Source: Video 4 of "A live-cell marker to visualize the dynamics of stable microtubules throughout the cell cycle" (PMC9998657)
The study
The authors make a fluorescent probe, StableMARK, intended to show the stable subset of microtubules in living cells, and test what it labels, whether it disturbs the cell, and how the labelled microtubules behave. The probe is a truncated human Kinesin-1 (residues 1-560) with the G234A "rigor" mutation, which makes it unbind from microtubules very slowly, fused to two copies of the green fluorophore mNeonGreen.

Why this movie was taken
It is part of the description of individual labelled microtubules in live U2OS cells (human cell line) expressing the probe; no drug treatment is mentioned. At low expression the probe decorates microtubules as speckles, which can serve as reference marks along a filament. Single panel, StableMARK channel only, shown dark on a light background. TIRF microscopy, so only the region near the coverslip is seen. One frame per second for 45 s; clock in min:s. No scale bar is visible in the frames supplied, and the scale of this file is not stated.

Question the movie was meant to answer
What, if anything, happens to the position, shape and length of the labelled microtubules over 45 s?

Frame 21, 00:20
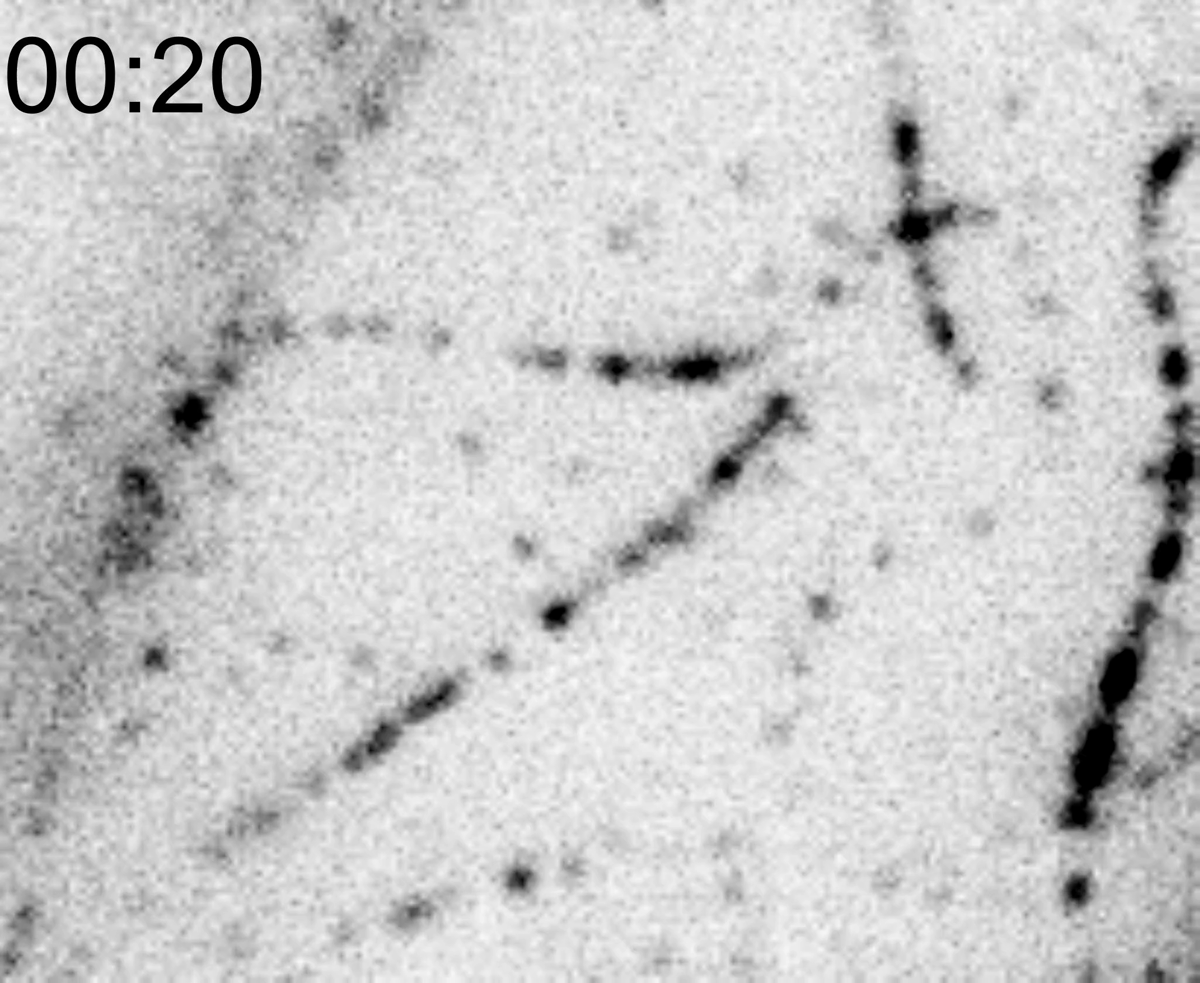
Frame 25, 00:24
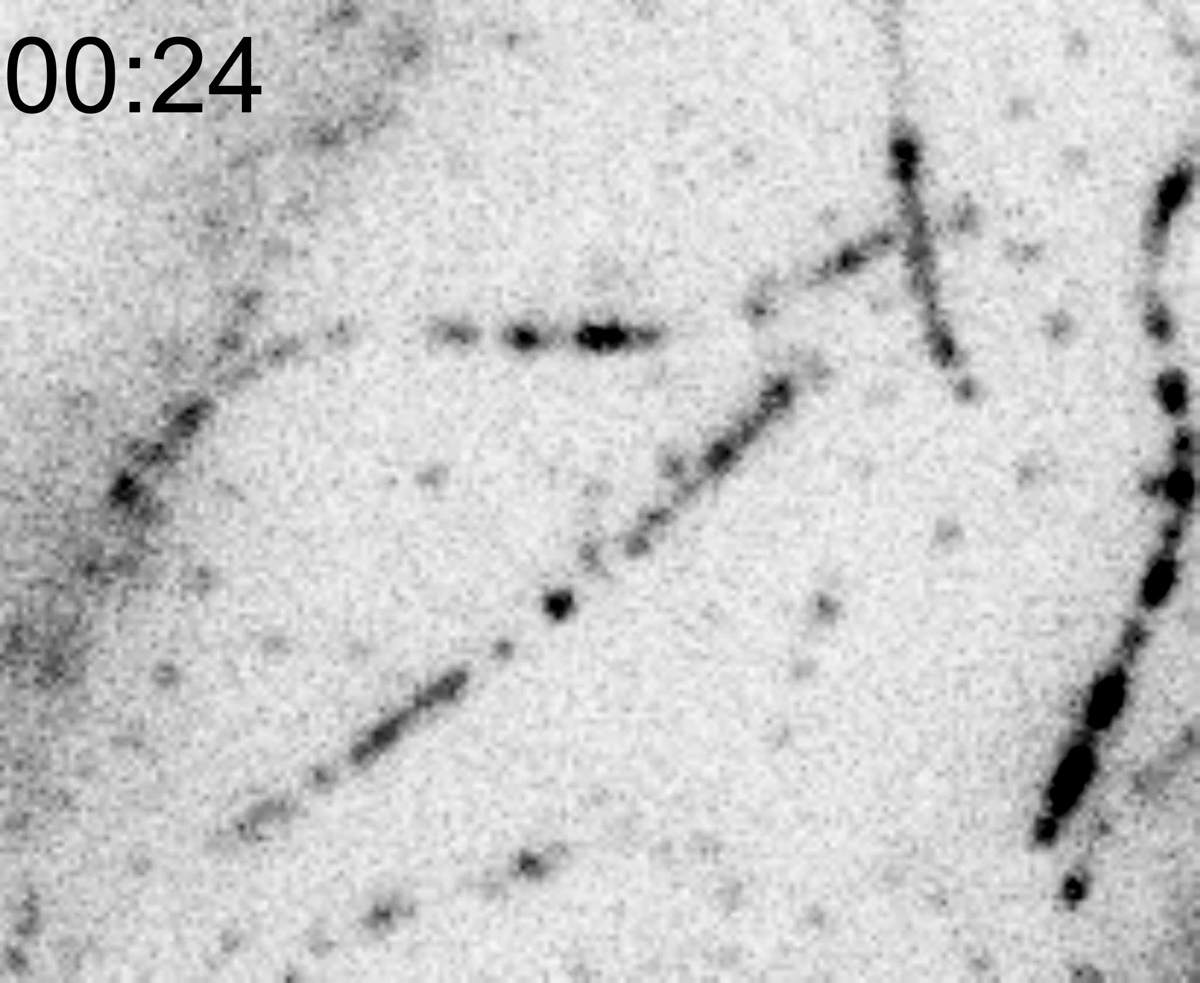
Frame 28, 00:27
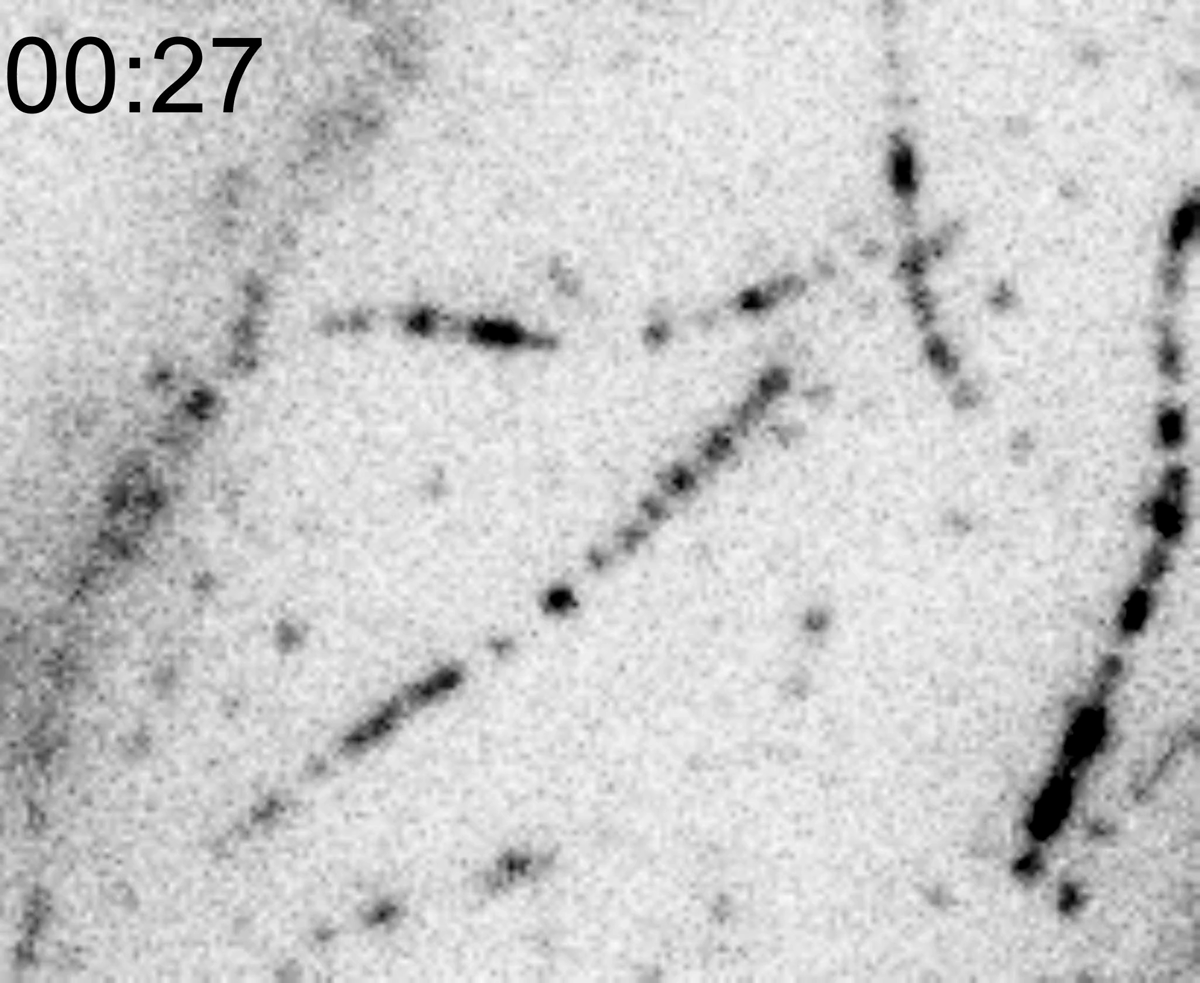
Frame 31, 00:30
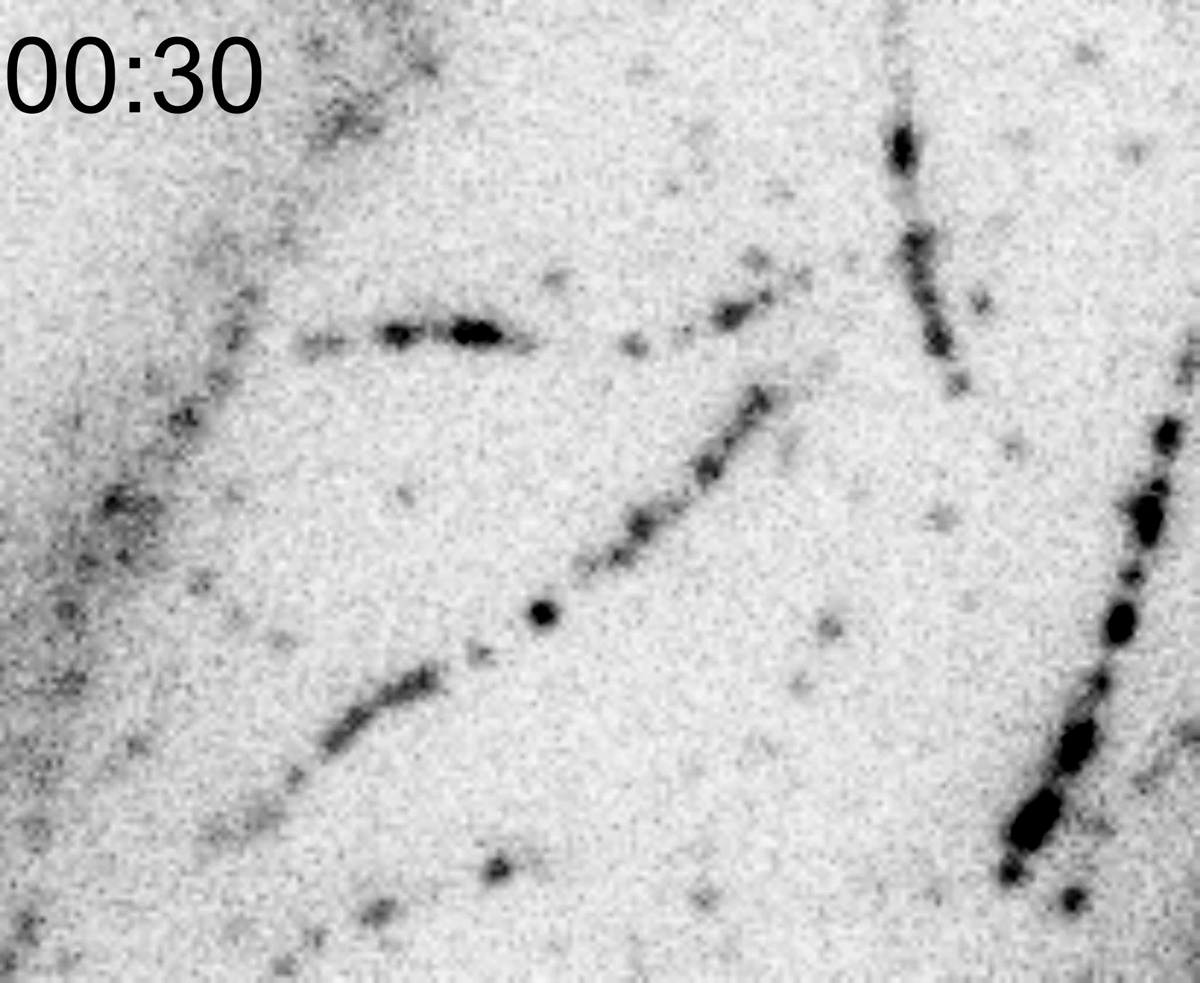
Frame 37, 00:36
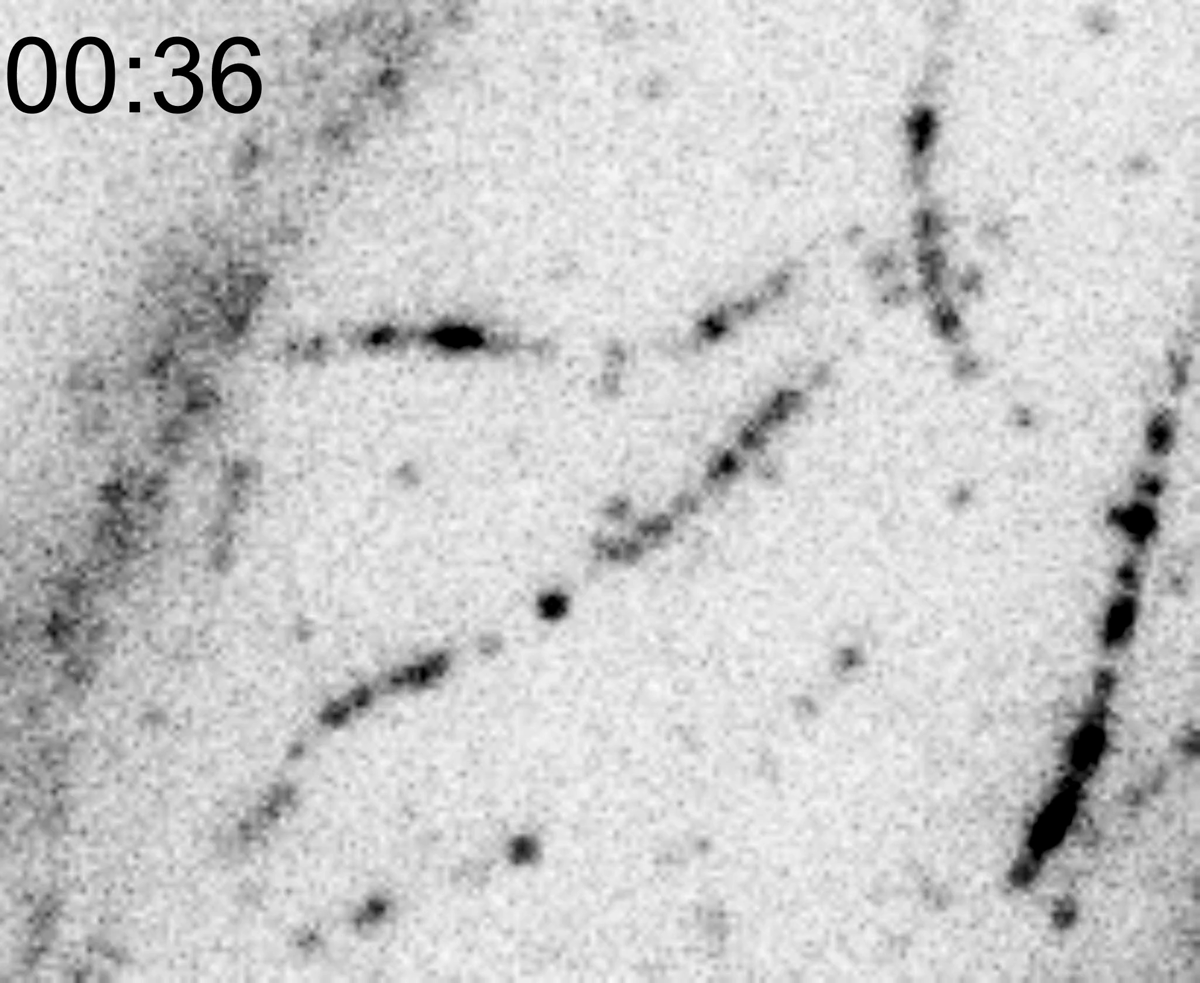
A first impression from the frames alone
A long-held bend disappears in about one second, together with the filament's lurch. Seen: for about 25 s the upper part of this filament keeps an S-shaped bend that holds its place while speckles slide along it. The bend is already loosening at 00:27. By 00:28 the upper part has swung out almost straight, and the dense lower end has lurched forward. After the partial recoil by 00:30 the bend does not reform. The notes explain the lurch by a motor stretching an elastic tether, and mention the rear swing without linking the two. Known: a bent microtubule stores elastic energy. Inference: losing a lateral pinning site could release that energy and push the end forward without any new motor stroke. A pull from the dense end could equally straighten the bend, so the order of events decides.

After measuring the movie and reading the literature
Sliding microtubule straightens as it jumps forward
In one filament, cut off by the edge of the movie, a bend unwinds over several seconds while the filament slides forward, and the sudden jump at the end is several times larger than the length freed by straightening the part we can see.

What drives this motion cannot be tested here: no motor is inhibited or imaged, and the filament's upper end lies outside the frame. What follows concerns one filament and one event.

The heavily labelled microtubule at the right edge begins with a hook at the top, a bulge to the right and a straight dense end. The first reader saw its bend hold for about 25 s and vanish in one second with a lurch, and proposed that stored bending energy might push the end forward.

The movement is real. Between frames 28 and 29 every trackable speckle jumps, while the cell edge and a spot below the tip hardly move. The bulge's bow halves, from 39.5 to 19.4 px, and does not return in view. The timing needs correcting, though. The upper curve fluctuates and then fades, its tilt falling from 14-18° in frames 18-23 to 12°, 6°, 0° and -4° at frames 24, 26, 27 and 28. From frame 20 to 28 the dense tip had already advanced about 89 px, roughly 1 µm.

A length balance tests the energy-release idea. If unbending pushed the end, the end should move by the length set free while material above stays put. Instead, speckles above the bulge moved 34-38 px and those below 45-48 px. Visible excess contour fell by 7 px, and all the visible slack was about 16 px. Most of the step is therefore translation of the whole visible filament. Of 8 steps of at least 15 px, only this one came with a large change of bow; a backward jump of 34-41 px at frames 33-34 occurred when the filament was nearly straight.

Some results point the other way. The upper tilt reached zero just before the jump, this largest step is also the one with the large bow change, and after frame 29 step and bow change correlate (r = 0.61). Release of an unseen bend above the field remains possible, and one frame per second cannot order events inside the lurch. A side arm at the bulge vanishes at frames 28-29 but also dims without a jump, and is bright during another jump.

Video 5, one of three other movies opened, shows a kink flattening over two seconds as the dense end appears to advance. The source paper reports sliding and deformation of stable microtubules; Fig. 3C follows another filament. Kent and colleagues showed that bends form against transient pins and relax when segments move. This is one further, cropped example.

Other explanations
1. Energy of the visible bend, freed by loss of a lateral pin, pushes the end forward (first reader). About 5% as the main cause. For: upper tilt gone one frame before the largest step; lower speckles move 7-14 px more than upper ones. Against: 7 px freed, at most 16 px if all visible slack were used, versus 45 px; the material above also moved forward.

2. Release or pushing from a bend or pin outside the field, above A. About 20%. For: the hook runs off the edge in early frames; everything in view moves down together, as a push from above would also give. Against: nothing; untested.

3. Release of a lateral contact at the bulge lets a tensioned filament swing straight. About 20% as a contributor to the bow change (can coexist with the main account). For: a faint side arm at the bulge (side signal 106-174 in frames 20-27, baseline about 65) falls to 91 at 28 and 65 at 29 and returns from 31-32. Against: one event, identity unknown; the signal also falls from 211 to 98 between frames 34 and 35 without a jump; and the backward jump at 33-34 happens while the arm is bright (187-211).

4. Focus, drift or splice artefact. Under 3%: neighbouring objects are still.

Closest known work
Nearest: PMC4790857 (Kent et al. 2016; passages opened). Photobleach-marked microtubules in LLC-PK1 cells bend when one portion is transported, dynein-dependently, towards a transient pinning point; on release the formerly stationary segment moves and the bend relaxes, or the bend backs away from an intact pin. Same: bends held for tens of seconds and lost by translation of marked segments. Differs: dynamic microtubules, whole bends in view, many events, dynein tested. Left as new: only one example on a stable, rigor-kinesin-labelled filament, cropped by the frame, with a jump larger than the visible freed length.

PMC5364406 (Katrukha et al. 2017; passages opened): kinesin-1-decorated, curved microtubules undulate, attributed to microtubule-specific force generators and suppressed by actin. Same: the curved, stable subset moves actively. Differs: no single straightening step analysed.

PMC9719553 (search abstract only): bending at pinning events in gliding assays, in vitro.

Bicek 2009 and Pallavicini 2014: seen only as references in PMC5364406; not opened.

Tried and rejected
A bend vanishing in a single second: the upper curve declines over about 5 s. Freed visible length driving the step: too short. A general link between step and bow change: r = -0.06 in frames 1-27, 0.61 in 29-45; the second is reported against my reading but is weak evidence, since the bow is small and the trace there touches the right border and the side arm. Whole-image registration was discarded because moving filaments dominate it. The trace above row 350 fails after frame 28 and was not used; arc excess after frame 40 is noisy. A tip step of 27 px at 24-25, with other speckles at 6-11 px, is probably a localisation error of the tip. Two scripts failed and were rerun corrected.

